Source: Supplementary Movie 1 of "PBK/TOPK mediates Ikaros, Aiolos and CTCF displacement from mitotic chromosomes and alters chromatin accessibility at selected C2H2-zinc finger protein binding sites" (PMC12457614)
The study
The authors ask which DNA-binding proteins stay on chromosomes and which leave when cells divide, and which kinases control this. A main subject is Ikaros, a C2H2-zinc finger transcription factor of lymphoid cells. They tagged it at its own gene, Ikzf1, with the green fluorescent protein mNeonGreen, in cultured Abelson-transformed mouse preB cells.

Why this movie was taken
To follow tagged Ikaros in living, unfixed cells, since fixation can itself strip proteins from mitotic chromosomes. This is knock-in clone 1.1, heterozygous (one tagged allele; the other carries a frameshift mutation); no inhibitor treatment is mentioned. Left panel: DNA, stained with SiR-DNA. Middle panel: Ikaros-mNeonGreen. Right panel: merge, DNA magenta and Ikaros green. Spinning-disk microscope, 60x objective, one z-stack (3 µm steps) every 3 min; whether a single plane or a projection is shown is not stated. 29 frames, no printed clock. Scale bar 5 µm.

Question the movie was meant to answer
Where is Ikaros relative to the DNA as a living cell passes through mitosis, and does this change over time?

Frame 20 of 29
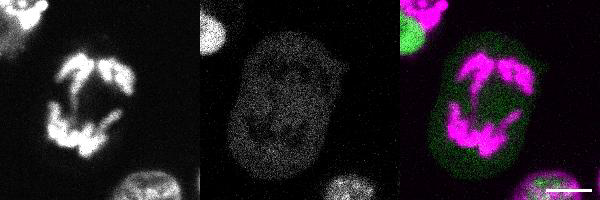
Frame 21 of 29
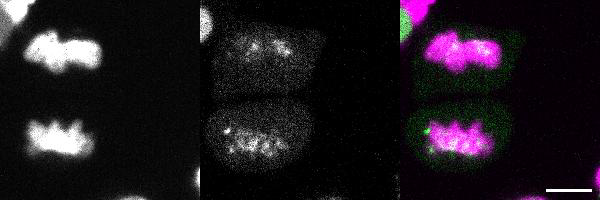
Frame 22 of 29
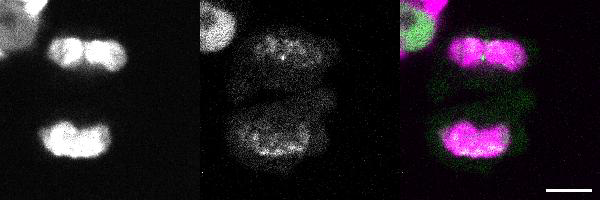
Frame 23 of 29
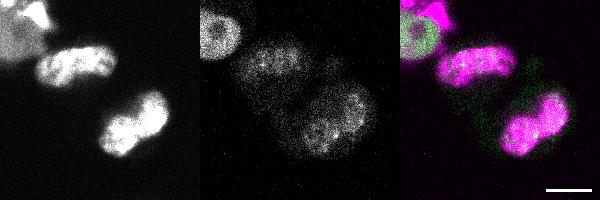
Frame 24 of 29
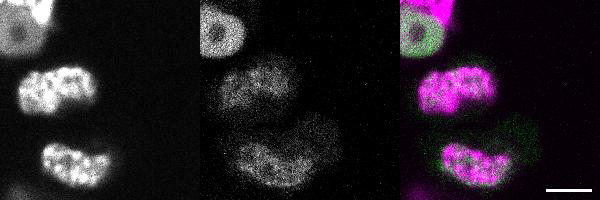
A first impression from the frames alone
Ikaros returns as pole-facing foci on still-compact chromosomes. Frames: both anaphase sets are Ikaros-poor in frame 20. In frame 21 both daughters carry Ikaros foci, mostly in the polar half of the DNA, and in frame 22 the lower daughter's foci form a line along the polar edge. The bias weakens in frame 23 and is largely gone by frame 24. The DNA is still dense at first return, so bulk decondensation is not required. Known: mouse chromosomes are telocentric, so pericentromeres lead in anaphase. Inference: major satellite heterochromatin is rebound first. A pole-to-midzone phosphatase/kinase gradient that permits rebinding on the polar side first is an equally good alternative.

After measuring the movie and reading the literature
Ikaros returns first at chromosomes' pole-facing side
In three of four filmed dividing mouse preB cells, the DNA-binding protein Ikaros clearly came back first on the pole-facing side of the still-compact chromosomes, most likely next to the centromeres, which the source paper already states and shows.

When a preB cell enters anaphase, its chromosomes are still nearly free of Ikaros. In frame 20 of Movie 1 the DNA carries about two thirds of the cytoplasmic signal, with no consistent bias. Three minutes later both daughters carry Ikaros at about 2.7 times the cytoplasmic level. The half facing the pole is about 1.5-1.6 times brighter than the half facing the sister, and at least 90% of the brightest pixels lie there. The bias survives erosion of the DNA mask, is not matched by the DNA stain, and is mirrored in the two sisters. It is small by frame 24.

Across the four movies, 3 of 4 cells (6 of 8 daughters) show this clearly at first return: Movies 1, 2 and 4. Movie 3 does not; one daughter is slightly biased the other way, with a modest polar bias only one frame later. The claim is therefore 'in most cells filmed'.

The two deciding tests cannot be run here: no centromere or satellite marker was imaged, and no movie removes the anaphase midzone gradient. I tried to separate discrete foci from a smooth gradient by lateral clumping. Clumping is strong at first return but also above noise before it, so the test does not discriminate.

The cause must be judged from the paper's other experiments. When PBK is inhibited or deleted, Ikaros decorates centromeric regions at metaphase (63/63 and 30/30 cells), before any anaphase midzone exists, and Aurora inhibitors had no such effect. Mouse centromeres sit at chromosome ends and lead in anaphase (established knowledge), so pericentric preference alone predicts a pole-facing line. The first reader's alternative, a midzone gradient, is thus weaker than 'equally good', though not excluded. Satellite identity in the movie and the role of nearby PP1 remain inferences.

Compact DNA at first return fits rebinding before bulk decondensation, but the DNA panel is display-saturated in 20-35% of each mass. Re-association within minutes of OTS514 at metaphase (Fig. 2a) is better evidence.

None of this is new. The Results state that Ikaros re-associates with pericentric regions during anaphase and telophase, citing these movies. Fig. 1a, 1c and Supp Fig. 1c picture the pole-side signal more sharply. The Discussion and review file propose PBK loss and PP1 as the cause. Only a polar/equatorial number from four cells and an untested gradient remain.

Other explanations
1. Midzone kinase gradient alone, about 8%; as a minor timing modifier on top of site preference, possible and untested. For: the bias lies along the spindle axis in 3 of 4 cells; midzone Aurora B and Cdk1 gradients exist (PMC6706241). My clumping test cannot exclude it. Against: centromeric binding appears at metaphase on PBK inhibition or loss; Aurora inhibitors gave no appreciable Ikaros change at metaphase, which does not test anaphase. So it is not 'equally good', but not excluded.
2. Nuclear-envelope or import-related accumulation on the polar surface, about 4%. For: Importin beta and Nup153 reach chromatin very early in anaphase (PMC3480639). Against: the bias survives mask erosion, and centromeric sites light up at metaphase.
3. Focus, blur, bleed-through or DNA thickness, about 3%. Against: erosion, low DNA asymmetry, negative green-DNA correlation before return, mirrored sisters. A z-plane effect is not fully excluded.

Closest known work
Nearest: PMC12457614 (source, opened): same cells, movies, timing and pericentric location. Left over is only a polar/equatorial number in 4 cells.
PMC4359306 (opened at passages): active TOPK/PBK lost at the metaphase-anaphase transition, linker phosphorylation reversed in telophase; HeLa, no Ikaros localisation or polar bias in those passages.
PMC6706241 (opened at passages): midzone Aurora B-Cdk1 gradient; basis for the gradient rival, not about Ikaros.
PMC3480639 (opened at passages): Repo-Man brings PP1 to chromatin at anaphase onset, bulk rather than pericentric.
Older Ikaros mitosis papers (source refs 16, 46) were not opened; the source says its pattern is consistent with ref 46.

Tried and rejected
DNA thickness, edge blur and bleed-through were tested and rejected. Clumping as a test of foci against gradient was tried twice and does not discriminate: chromosome arms and gaps give clumping before return as well. A bystander post-mitotic cell in Movie 4, frames 1-6, is cut by the frame and has no visible sister. Searches 18-20, 22, 23, 25 and 26 found no separate paper on polar Ikaros return.

